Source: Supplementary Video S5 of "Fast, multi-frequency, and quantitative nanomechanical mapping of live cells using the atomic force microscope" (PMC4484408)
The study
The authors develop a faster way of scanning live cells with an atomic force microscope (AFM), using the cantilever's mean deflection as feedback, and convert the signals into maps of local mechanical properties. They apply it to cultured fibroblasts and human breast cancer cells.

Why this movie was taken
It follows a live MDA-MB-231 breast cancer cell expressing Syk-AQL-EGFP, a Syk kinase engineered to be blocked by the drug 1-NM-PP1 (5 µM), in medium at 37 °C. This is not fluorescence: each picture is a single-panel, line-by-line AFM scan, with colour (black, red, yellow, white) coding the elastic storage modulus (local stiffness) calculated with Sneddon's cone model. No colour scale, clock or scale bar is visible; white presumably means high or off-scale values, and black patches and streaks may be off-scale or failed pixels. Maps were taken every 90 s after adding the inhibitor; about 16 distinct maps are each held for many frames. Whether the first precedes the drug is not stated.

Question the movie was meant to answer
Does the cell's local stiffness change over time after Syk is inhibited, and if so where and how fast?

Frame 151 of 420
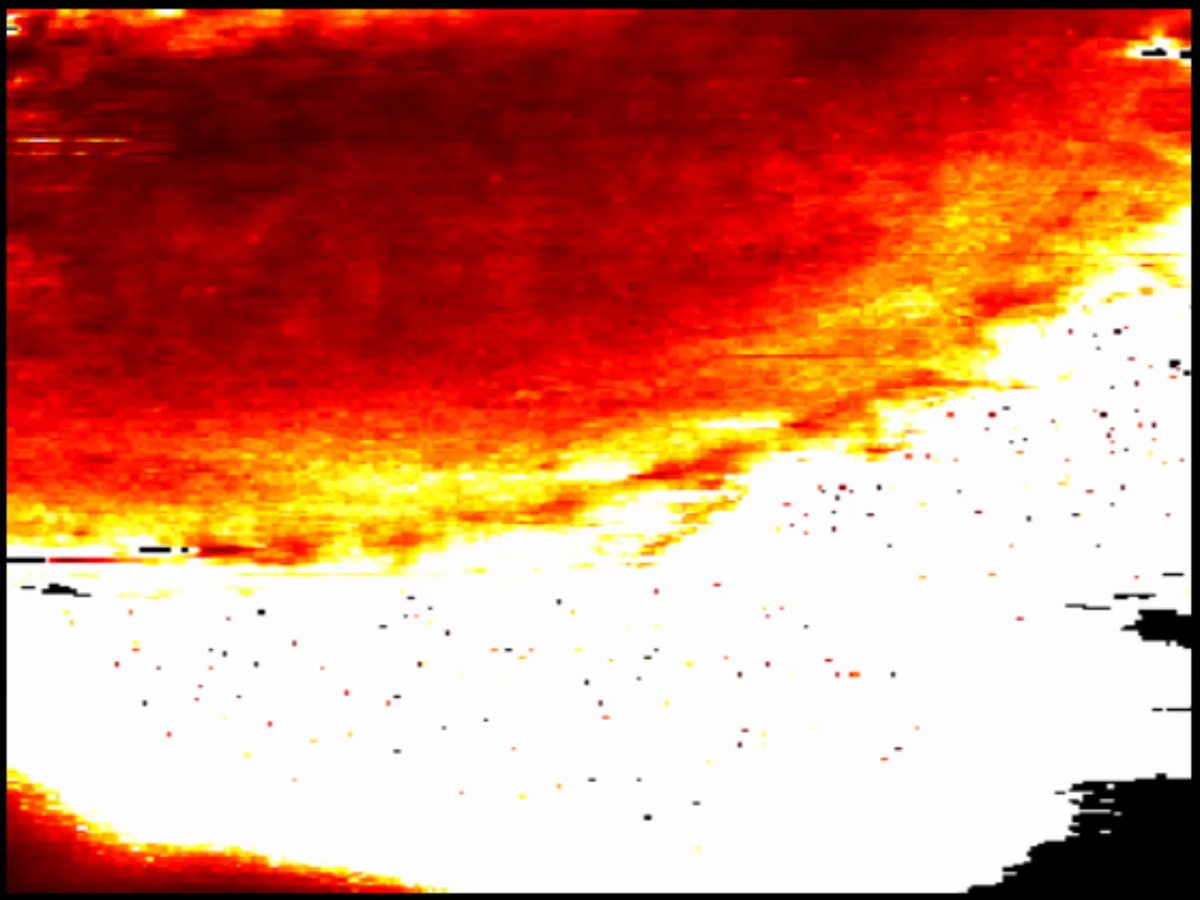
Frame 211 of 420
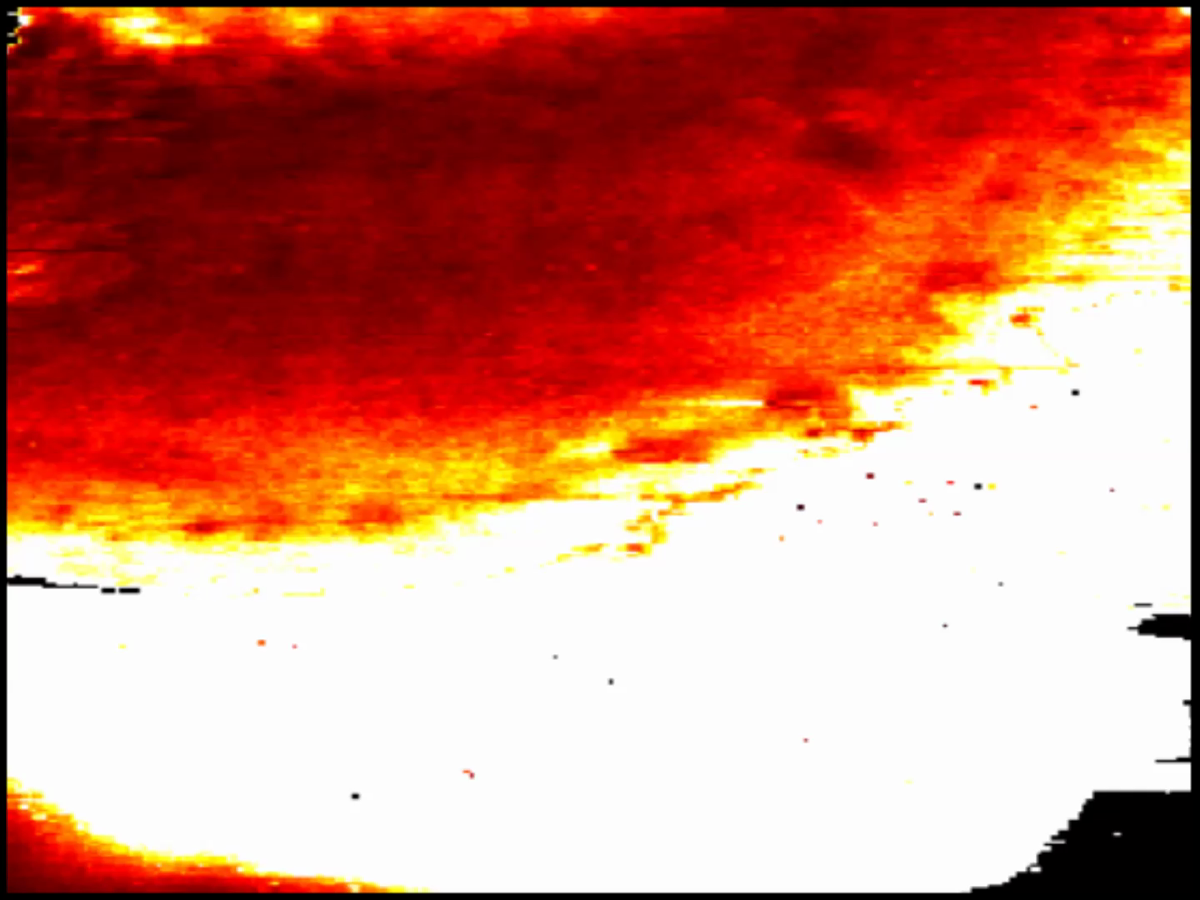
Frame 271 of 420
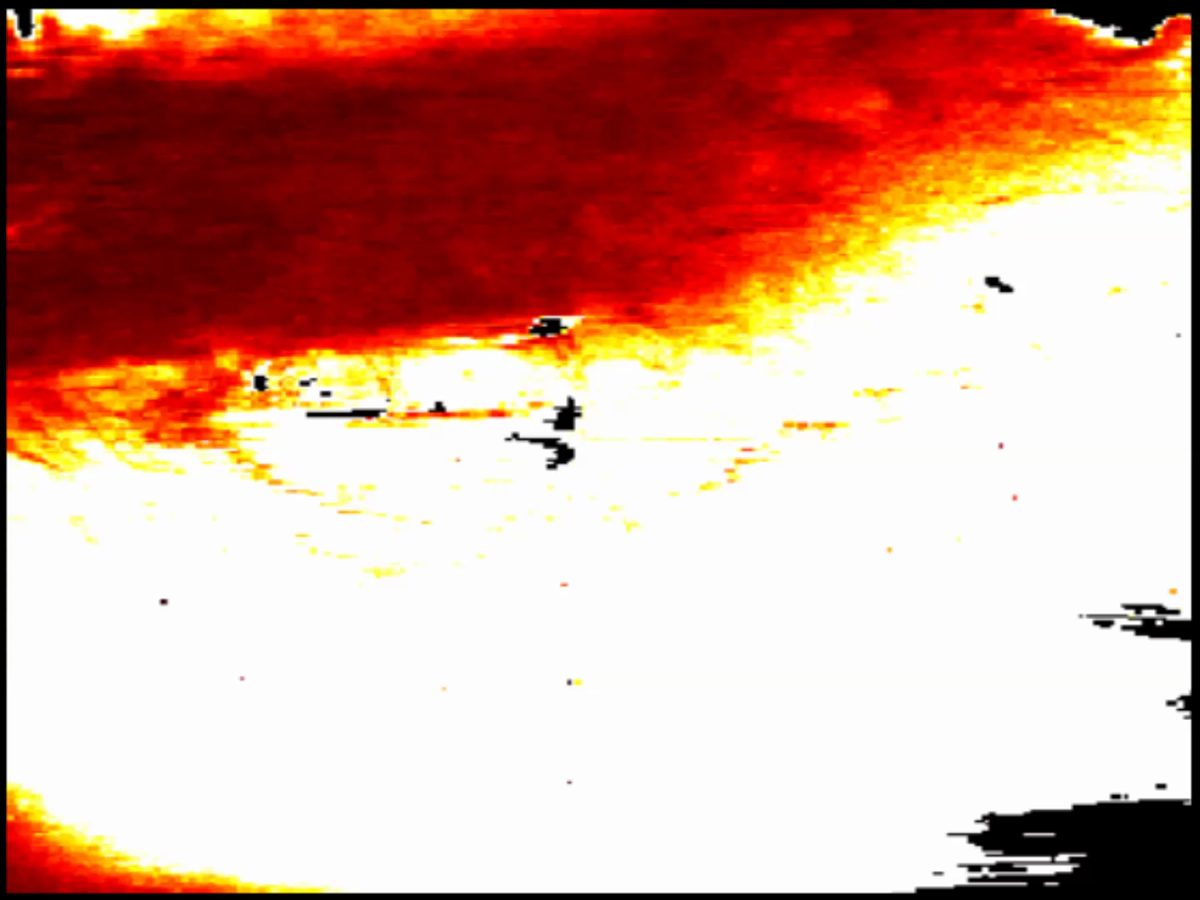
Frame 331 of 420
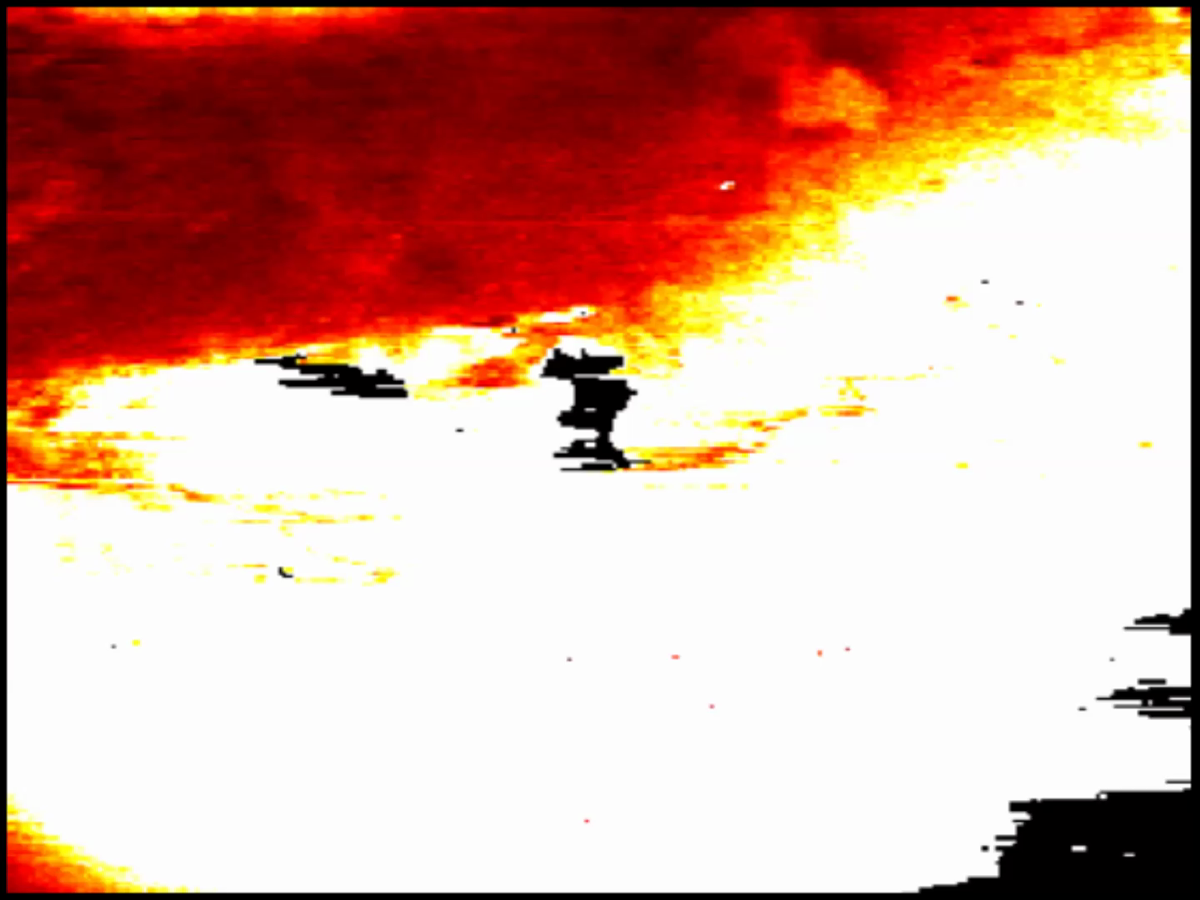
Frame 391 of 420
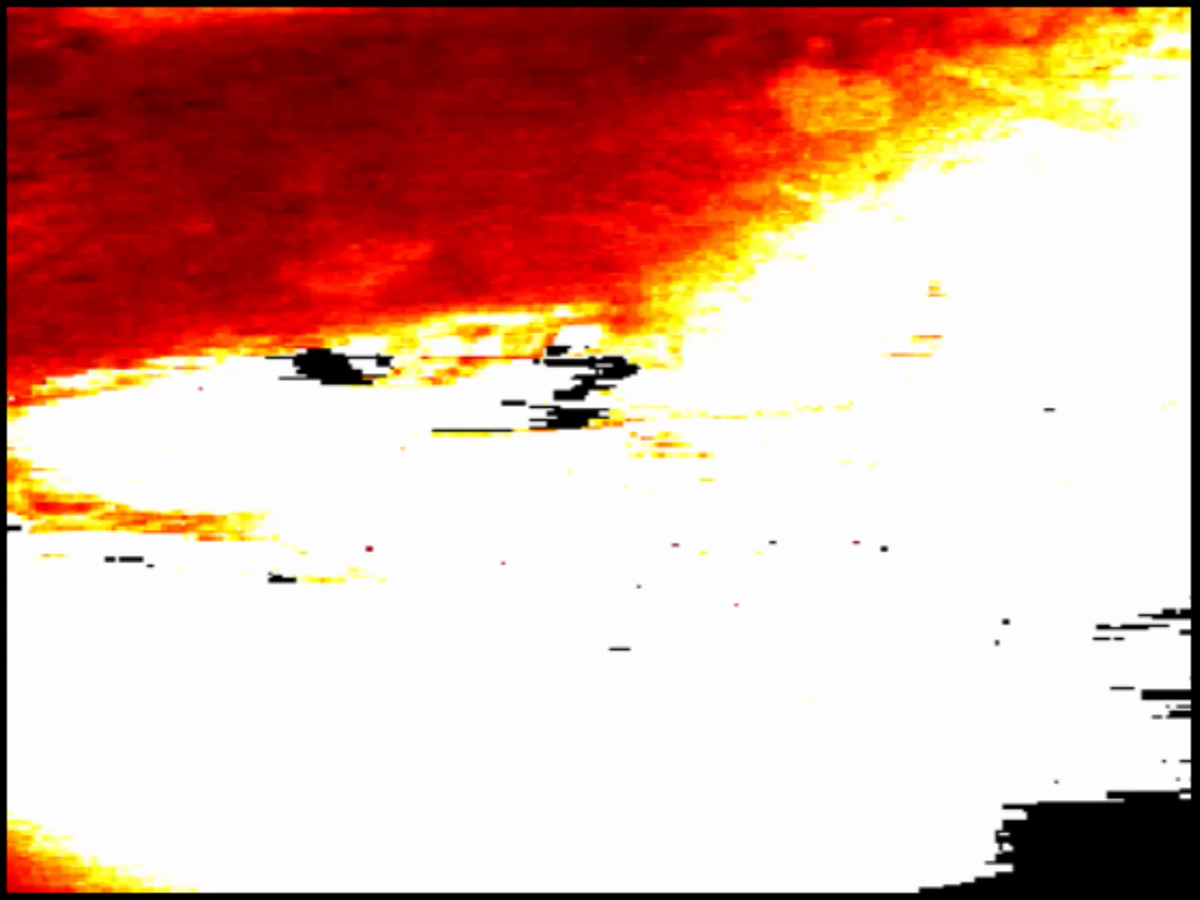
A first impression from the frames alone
The stiff belt does not travel with the body when body and lamella separate. Up to frame 211 stiffness rises gradually from the soft body into the belt. At frame 246 it becomes a step, and at frame 271 much of the lower body edge reads soft almost up to the hole, with little of the former belt on the body side. The oblique edge, where the lamella stays attached, keeps its gradient. If the belt were tensed cortex belonging to the body, some stiff rim should have stayed on the body. Its loss suggests the belt was mostly a property of the thin spread sheet, either through the tip feeling the dish or because the sheet's tension was released. The tear therefore acts as an internal test of how much of the apparent drug response was cortical stiffening. The pattern is seen; the interpretation is inference.

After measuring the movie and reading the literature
Broad stiff belt shrinks where cell edge tears
In the one cell filmed, where the thin edge tore away from the body the broad stiff-looking belt shrank to a narrow rim, probably because much of it came from the thin sheet over hard glass, although cell height, which would test this, was not released.

Thickness was not measured here: the height map of this cell was not released, so the cause of the change below is untested. Everything rests on one cell and one tear; the five companion movies are other channels of the same scans.

After the Syk inhibitor is added, a belt of rising stiffness lies between the soft body and the thin margin. In map 9 of 14 a step appears at the lower side of the body, and in map 10 a hole opens. The first reader noticed that the belt did not stay with the body.

That is largely right. The soft-to-stiff transition shrinks from 36-52 pixels in maps 4-9 to 7-15 in maps 10-14. From map 9 to map 12 it narrows in 93 of 95 columns, to less than half in 80. The body inside stays soft. At the oblique edge, where sheet remains, it also narrows in 50 of 50 columns from map 9 to 10, but in none to less than half. The difference is one of degree.

Several results limit the reading. The body keeps a rim 4-5 pixels wide, with a loss peak in 15 to 21 of 21 columns. The edge was already sharp in maps 1-3, before the belt existed, although the sheet was attached. So the tear cannot tell how much of the apparent drug response was thickness.

Three of three patches of remaining sheet read stiffer after the tear, which disfavours simple softening by release of tension. This is weaker than it first seems. On the oblique side the body retreats by about 30 pixels in the same step, so fixed patches may pass from the body's flank to outer sheet that was already saturated. Indentation there did not fall and deflection did, so load may also matter.

The most likely explanation, at about even odds, is that much of the belt's width came from thin sheet over glass and the taper joining it to the body. The movie uses the uncorrected Sneddon cone model, and the authors show on a fibroblast that a thickness correction removes peripheral stiffening. The explanation is thus known in general and is not applied to this cell.

The rim could be a transverse arc left as the new margin; the authors report such arcs. But the bright deflection line along it is not proof, since hole walls facing opposite ways differ several fold and fibroblast edges are bright too.

What is left as new is small: a spontaneous tear as a partial internal comparison. Height data with a finite-thickness correction, actin imaging and more cells are needed.

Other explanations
1. Tensed actin arc or cortical band belongs to the body and is compressed into the rim (about 0.25; may coexist). FOR: loss and indentation rim in most columns; a wider low-indentation band in map 9 before the hole; the authors describe lateral actin bands or transverse arcs here; at storage 0.35-0.45 the torn edge has loss 0.78 against 0.49 in the pre-tear belt and 0.22 in a cell-body-free corner. AGAINST: no storage ridge; the rim sits on a steep edge. The bright A0 line (up to 0.99) is not clean evidence: in map 10 the hole wall facing right reads 0.5-1.0 and the wall facing left 0.18-0.27, as feedback overshoot would give, though real structure could differ too. Free edges are also bright in A0 on the fibroblast of Fig. 4b. No actin channel exists, so untested.

2. Tension release softened the sheet (about 0.1). AGAINST: 3 of 3 remnant patches read stiffer, not softer. This is weakened because the patches are at fixed positions, so release is disfavoured and not excluded.

3. Scan, feedback or load artefact at the new edge (about 0.1). FOR: step along scan lines, failed pixels in the hole, lower A0 in remnants. AGAINST: the narrow edge persists over five maps and the boundary is seen in storage, loss, indentation, A0 and A1.

4. Global instrument or display change (about 0.05 at the tear). AGAINST: storage in body centre and dish does not jump at map 10 (0.17 to 0.15; 0.99 to 0.99). It stays open for the belt's onset near map 4, when A1 falls over the whole cell.

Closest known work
PMC4484408 (opened, source; nearest): same movie, same thickness effect shown on a fibroblast. Left as new: only that a spontaneous tear in one cell narrows the stiff belt on the torn side more than on the attached side.

PMC4759531 (opened in passages): BECC correction on thin gels and fibroblasts, stiff-substrate artefacts under thin samples; no tearing cell.

PMC3718327 (opened in passages): review of transverse arcs as curved contractile bundles not directly joined to focal adhesions; supports the arc rival, no AFM test.

PMC6531482, PMC11796028 (search hits, not opened): cell stiffness by other means and AFM map software. The original BECC paper (Gavara and Chadwick 2012) is cited by the source but was not found or opened.

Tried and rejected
- A0 ridge as proof of an actin cable: not accepted, because opposite hole walls differ strongly.
- Loss rim as generic body-to-dish mixing: not supported by the corner control.
- Remnant stiffening as a decisive test: downgraded after aligning to the cell margin; the body edge retreats in the same step. The margin finder fails in the left patch in maps 7-9 and 12 (it jumps to the body), so those rows are not used.
- Row step at map 9 across the sheet side: no step at row 115, but storage is saturated there, so inconclusive.
- Width on the oblique side after map 11: few measurable columns (16, 4, 2), not interpreted.
- Literature searches for a tearing cell used as a stiffness test found none; limited to open titles and abstracts.

